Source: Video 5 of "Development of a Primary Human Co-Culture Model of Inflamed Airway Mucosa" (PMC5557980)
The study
The authors grow human airway basal cells from one donor at an air-liquid interface on the underside of 3 µm pore transwell filters, add human blood neutrophils to the basolateral (upper) compartment, and study neutrophil behaviour at this epithelium with micro-optical coherence tomography (µOCT).

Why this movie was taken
It is the vehicle control for a test of CDC, an inhibitor of 12-lipoxygenase, the enzyme that makes the lipid chemoattractant hepoxilin A3. The epithelium was pre-treated with DMSO (1:1000) for two hours, washed, infected apically with Pseudomonas aeruginosa PAO1 for one hour, and washed again before neutrophils were added. This is a label-free 3D rendering: grey brightness is reflected light, not a stain. The sample is imaged from below through a transparent holder bottom about 100 µm from the transwell; the apical side faces down. Methods give one volume every 10 min over two hours, kept near 37 °C. No clock or scale bar is visible in the frames supplied.

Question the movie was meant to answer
Where are neutrophils relative to the vehicle-treated, infected epithelium, and does their distribution change over time?

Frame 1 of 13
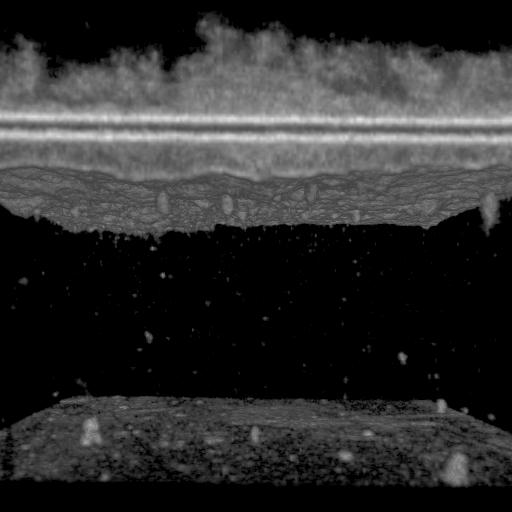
This is a human airway lining hung upside down. The epithelium grows beneath a porous filter, whose two surfaces reflect as paired bright bands, and its apical face borders the fluid below. The ragged, scattering layer above the filter is most likely neutrophils that have settled in the basolateral compartment, although without a label single cells cannot be resolved there.

In other work, epithelium infected apically with P. aeruginosa makes hepoxilin A3 through 12-lipoxygenase and releases it apically. The resulting gradient draws neutrophils through the filter pores and between epithelial cells into the lumen. DMSO should leave this pathway intact, so this movie shows the uninhibited response against which CDC is judged.

At the start, the epithelium is a continuous, gently undulating sheet, with no gap visible in this view despite the hour of infection. Most of the presumed neutrophils are still basolateral. A few bright bodies cling to the apical surface, and others float in the fluid or rest on the holder floor. The larger ones could be neutrophils that have already crossed, but shed epithelial cells or mucus clumps would look similar; the smallest specks are probably debris. A rising apical count would favour migration.

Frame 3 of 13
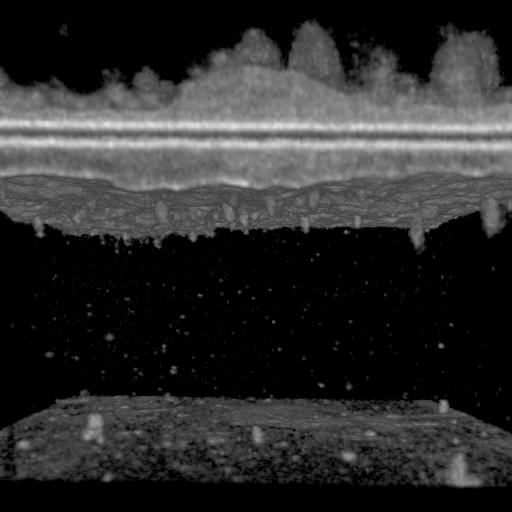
The presumed neutrophils have regrouped on the basolateral side, and the first signs of crossing are appearing. Frame 2 exactly repeats frame 1, so this is a single step between distinct volumes: 10 minutes, or 20 if the repeat stands in for a missed scan. In that time their diffuse layer has thinned in places, most strongly along one side, and gathered into a dense central mound with rounded domes. Each dome is probably a cluster of many cells. Activated neutrophils elsewhere recruit one another with leukotriene B4, so swarming could explain this, but passive settling and clumping could too. The thinning alone therefore cannot be counted as migration.

Apically, several bodies now hang where none stood out before, while most earlier ones remain in place. This modest rise fits early neutrophil transmigration toward a lumenal attractant such as hepoxilin A3, although shed cells or captured debris remain possible. The epithelium keeps its thickness and shows no visible hole, so any crossing is not through gross damage. The larger bodies on the holder floor have changed little, so few new arrivals seem to have dropped there.

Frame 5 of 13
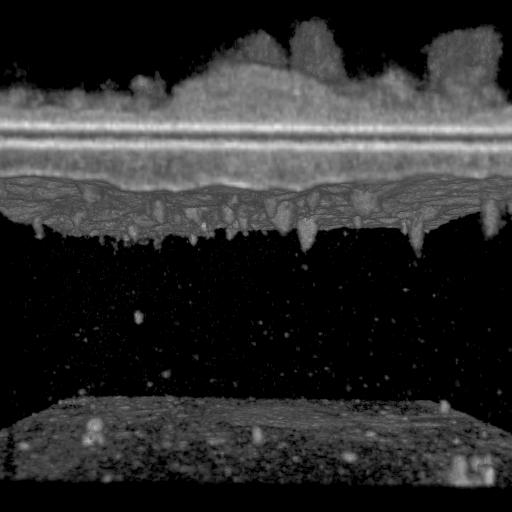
Neutrophils now appear to be accumulating at discrete points on the apical surface. A small stub that hung from the epithelium has become a large tapering body, and broad new bodies stand out beside it and farther along the sheet. Frame 4 exactly repeats frame 3, so this growth took one step between distinct volumes, 10 to 20 minutes, which is too fast for cell division. Repeated exit at one site or nearby crawling cells joining a cluster would explain it; in intestinal epithelium imaged the same way, neutrophils cross in discrete clusters at scattered sites [PMC5377939]. Captured mucus or shed cells remain possible.

The other large bodies have stayed in place, one of them lengthening slightly, so adhesion or mucus probably holds them against gravity. Some material may be falling: one group on the holder floor has enlarged, but no descent was captured.

Basolaterally, the loose haze has thinned only slightly and one dome has broadened while the mound persists, so a large reserve remains and has hardly been drawn down. The epithelium remains continuous and similar in thickness, arguing against gross rupture.

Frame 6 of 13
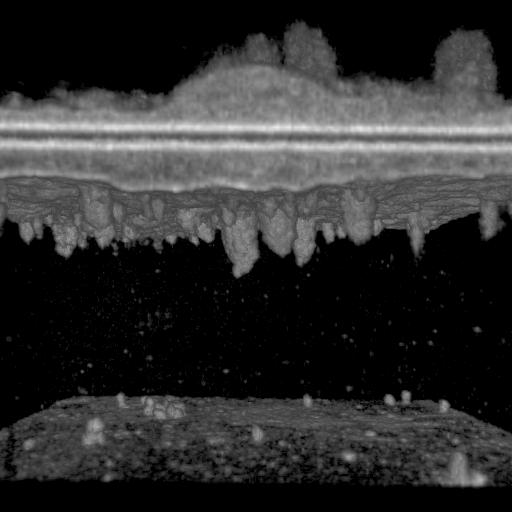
Neutrophil delivery to the lumen appears to have accelerated sharply within one step of about 10 minutes between successive volumes. The silhouette of material hanging below the sheet has grown about sixfold: small apical stubs have become broad, hanging masses near the middle of the sheet, several neighbours have lengthened or widened, and new clusters have appeared along one side. This strengthens the case for transmigration: sparse floating material could hardly supply so much so quickly, though captured mucus or merging of cells already across could add to it.

Growth is patchy. Two established bodies toward the other side barely changed, so crossing is probably concentrated at local sites. In other work, neutrophils that have crossed release leukotriene B4, amplifying the hepoxilin A3 signal [PMC5557605]; that feedback could explain the surge, but mediators are not visible here.

New bodies, including a group, now rest on the holder floor, suggesting that some cells detach. Basolaterally, a small dome and a peak have flattened, but the mound persists. The epithelium remains continuous and similarly thick, arguing against gross rupture.

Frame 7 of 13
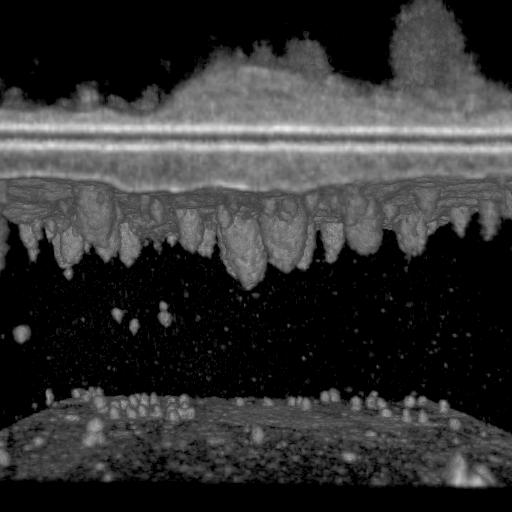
Neutrophils now appear to be shedding from the apical clusters as well as joining them. Where a few bodies lay on the holder floor, dozens of discrete, similarly sized ones now rest, as expected of single cells or small clumps, and others hang in the fluid, one just below a cluster tip. Cells of neutrophil size and density should sink about 100 µm within a minute or so, so catching several in mid-fluid suggests continuing release, probably as outer cells lose their hold.

The apical clusters have about doubled their hanging silhouette again, so arrival probably outpaces loss. The thin body that barely changed before has roughly doubled in width, by its own growth or by a new cluster joining it, and new clusters hang from previously bare epithelium; crossing is therefore less restricted to fixed sites than I suggested.

Basolaterally, one dome has shrunk while another has grown taller, so the reserve is reorganising, not simply draining. The epithelium remains continuous and similarly thick, which still argues against gross rupture.

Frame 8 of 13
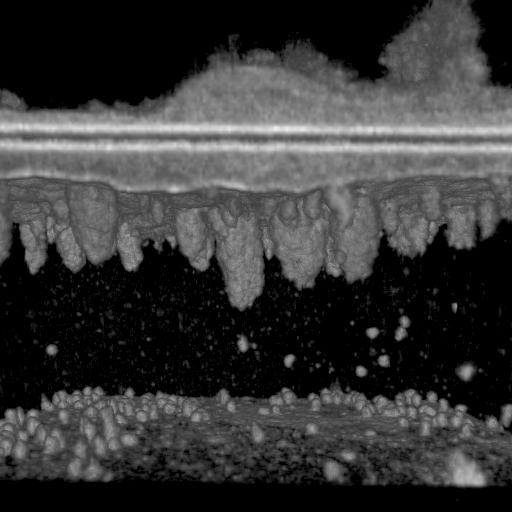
Neutrophils now appear to be leaving the apical clusters in large numbers while others keep joining. The single-cell-sized bodies on the holder floor have roughly doubled or more, crowding densely toward both sides. The cells suspended earlier have gone and new ones hang mostly elsewhere, as expected if cells sink within minutes and are continually replaced, so the floor is the running tally of release.

Several clusters still lengthen or widen despite this loss. The central one extends further and two neighbours reach deeper, so supply across the epithelium probably still exceeds shedding. One cluster became broader and more ragged without lengthening, perhaps because outer cells are poorly held. The floor near the middle stays sparse despite the longest cluster above, so big clusters need not shed most, though drift or depth could explain this.

Basolaterally, small domes have flattened and the tall one has become irregular, consistent with local depletion or regrouping; the central mound persists. The epithelium remains continuous and similarly thick.

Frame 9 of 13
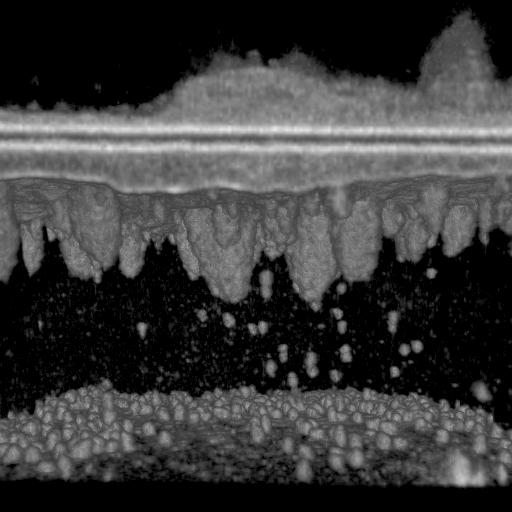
Neutrophil release from the apical clusters has probably risen again and may now be catching up with arrival. About twice as many cell-sized bodies hang in the fluid, most below the central clusters, and the holder floor has gone from patchy to nearly carpeted along its far part. The formerly sparse middle has filled, so my suggestion that the largest clusters need not shed most now looks weaker. Some bodies are paired or elongated, so cells may fall as small clumps; sinking during the scan should add little stretch if a volume takes about 13 s, as in earlier µOCT work [PMC5377939].

The clusters are remodelling rather than all growing. The longest has shortened slightly but broadened, perhaps by merging with its neighbour; the next has lengthened, with a small body at its tip that may be about to detach. Falling cells must be replaced for the clusters to stay this large, so crossing probably continues.

Basolaterally, the tall dome has narrowed and lowered, consistent with depletion or regrouping, while the mound persists. The epithelium remains continuous and similarly thick.

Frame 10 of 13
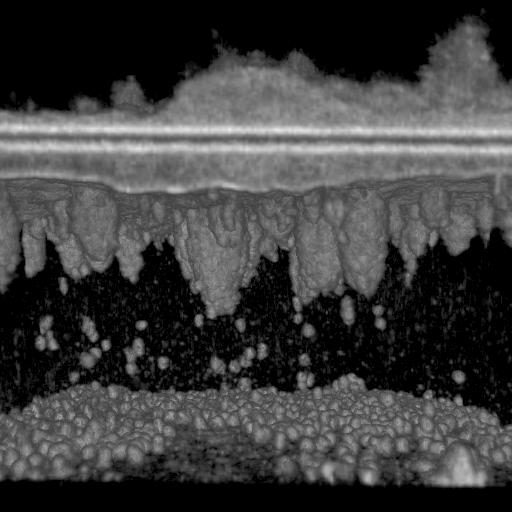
Neutrophil arrival at the apical clusters still exceeds loss, even as release reaches its highest level so far. The clusters' hanging silhouette has grown by about one sixth, far less than in the early surge, while the lumenal tally keeps climbing. The holder floor has gone from crowded to nearly confluent, with cells packed shoulder to shoulder except in a nearer patch. A new heap there could be a fallen clump, or cells that crawled together.

The longest cluster and a neighbour have lengthened, while the one between them has lost the small body at its tip, probably by detachment. A loose column of bodies runs from that cluster's edge toward the floor, as repeated release from one site would produce. Shedding has also spread: about a third more bodies hang in the fluid, many below the side clusters that previously released few, and several of those clusters look more ragged.

Basolaterally, a small dome has risen from nearly flat ground, and the tall one has broadened again, so regrouping continues and a reserve remains. The epithelium is still continuous and similarly thick.

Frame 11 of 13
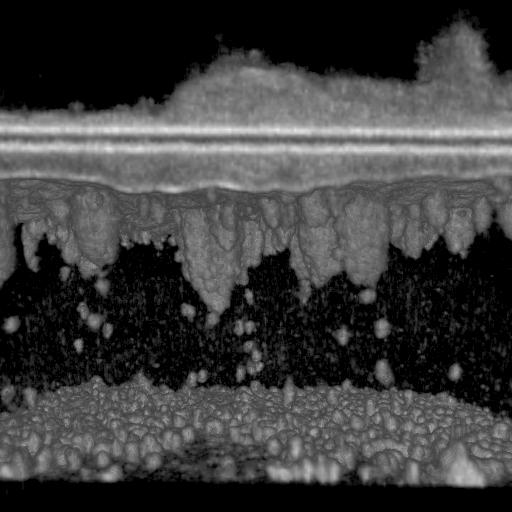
Neutrophil loss from the apical clusters now exceeds arrival, reversing the growth of the last interval: their hanging silhouette has shrunk by about one fifth. One hanging cluster beside the longest mass has shrunk to short stubs, its neighbour near the edge has thinned, and several others have shortened or lost trailing tips. The longest cluster keeps its reach but tapers more, as if its outer cells were peeling away. One broad cluster toward the side has held its bulk, so some crossing may continue.

The bodies hanging in the fluid have fallen by roughly 40%, so the shrinkage probably reflects weaker resupply as well as shedding; a clump falling between volumes would also fit. On the holder floor, cells fill more of the bare patch and their outlines merge, perhaps through spreading or stacking. The heap on its far side has gone, so it was probably loosely held.

Basolaterally, small domes have flattened almost completely and the tall one has narrowed, consistent with local depletion, but the central mound remains. The epithelium is still continuous and similarly thick.

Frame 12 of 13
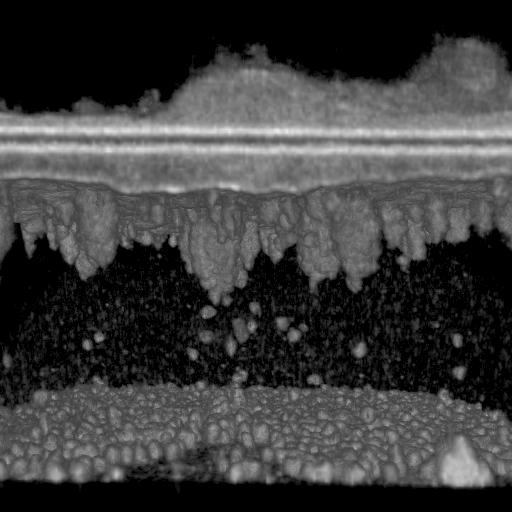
Neutrophil loss still exceeds arrival, and the apical clusters are shrinking as fast as in the last interval: their hanging silhouette has dropped by about another fifth. The longest cluster has lost its tapering end and now finishes in short lobes, its large neighbours have thinned, and clusters near one edge have lost about half their bulk. A short cluster between the central masses has lengthened a little, so resupply probably continues locally.

Release has not stopped. Roughly as many cells hang in the fluid, but in new positions, with more below the central clusters and fewer toward one side. On the holder floor, cells have filled more of the bare patch, by landing or spreading; now that the floor is nearly confluent, it records further arrivals poorly.

Basolaterally, small domes have risen again where they had flattened, so regrouping explains them better than the depletion I suggested. The tall dome has slumped into a broad, rounded mass, and the central mound persists, so waning supply would not simply reflect an exhausted reserve. The epithelium remains continuous and similarly thick.

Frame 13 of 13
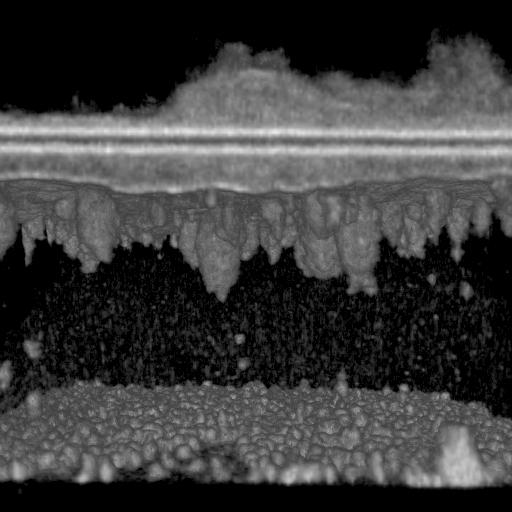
Neutrophil release from the apical clusters appears to have fallen sharply. Only a handful of cell-sized bodies remain in the fluid, and the group below the central clusters is down to two. Because cells sink within minutes, this samples only very recent release and could be a brief lull.

The clusters have not collapsed, but they are still losing bulk, by about one eighth in this interval, which leaves their hanging silhouette a little over half its peak. The longest keeps its reach but is narrower and smoother, a neighbour has lost its trailing tip and rounded off, and another now ends in two lobes. Probably the loosest cells have gone and the rest are held by adhesion or mucus. Arrival therefore still lags behind loss, though the gap is narrowing; tighter packing of the remaining cells could account for part of the shrinkage.

Basolaterally, small domes have flattened again while the mound's crest has risen, so cells still regroup and a reserve remains. Overall, the presumed neutrophils went from mostly basolateral to abundant on the apical surface and holder floor, beneath an epithelium that still looks continuous: the uninhibited response for comparison with CDC.

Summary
Infected airway epithelium recruits neutrophils across itself into the lumen. In other work, it releases hepoxilin A3 apically to start this crossing, and neutrophils that have crossed add leukotriene B4 [PMC5557605].

The 13 frames hold 11 distinct volumes, because frames 2 and 4 exactly repeat 1 and 3. The repeats may stand in for missed scans, so each time is a range. At first the presumed neutrophils were mostly basolateral. By frame 3 (10–20 min) their layer had thinned and gathered into a mound and domes, and a few bodies had appeared apically. Apical clusters grew by frame 5 (20–40 min) and surged by frame 6 (30–50 min), suggesting crossing at local sites. From frame 7 (40–60 min) cell-sized bodies appeared in the fluid and by the dozen on the holder floor, as expected if cells dropped from the clusters. Clusters and suspended cells both peaked at frame 10 (70–90 min), when the floor was nearly confluent. By frame 13 (100–120 min) the clusters' hanging silhouette had fallen by over 40% and few suspended cells remained, suggesting that arrival slowed first and release later. The basolateral mound persisted, so slowing need not mean an exhausted supply. The epithelium stayed continuous and similarly thick, arguing against gross rupture.

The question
The presumed neutrophils began mostly basolateral (frame 1). They then appeared as clusters hanging from the apical surface (frames 5–6) and as cell-sized bodies in the fluid and on the holder floor (frames 7–8). By frames 11–13 they nearly covered the floor, while smaller clusters and a basolateral reserve remained. The shift in distribution is clear.

The movie answers the question partly. Nothing labels the cells, and no individual is seen crossing, so their identity and route through the epithelium are inferred. Clusters and a crowded floor prevent full counting. In the companion CDC movie, hanging clusters of this size do not form and floor cells stay sparser, which fits dependence on 12-lipoxygenase, but one run of each needs replicates.

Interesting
1. Apical neutrophils build cohesive clusters before many fall (frames 6–8). Crossing hot spots, leukotriene B4 swarming or mucus could explain this. The companion movie of fMLP-driven migration shows similar clusters, so they need not depend on infection. In intestinal epithelium, blocking CD18 left neutrophils more clustered and attached [PMC5377939], so CD18 is probably not the only glue. I am confident of clustering, unsure of cause. Image labelled neutrophils faster, with mucus stained; block the leukotriene B4 receptor BLT1, and test whether CD18 is needed for release here.

2. Release wanes while a basolateral mound remains (frames 11–13). The gradient may fade, or the remaining cells may be unresponsive, dying or unable to reach pores. Confidence is moderate that clusters shrink, low on cause, since suspended cells sample only recent release. Image longer, measure lumenal hepoxilin A3, add fresh neutrophils or attractant late, and stain for viability.

3. Fine specks in the lumenal fluid become much denser, mostly after frame 8. They also rise to the end in the CDC movie, where few cells cross, but level off in the fMLP movie despite many crossed cells. Neutrophil load alone therefore explains them poorly; multiplying PAO1 would fit, as could neutrophil debris, extracellular DNA, or differences in noise and rendering. Confidence is low. Use fluorescent PAO1, DNA dye or DNase, neutrophil-free controls, and fixed rendering thresholds.

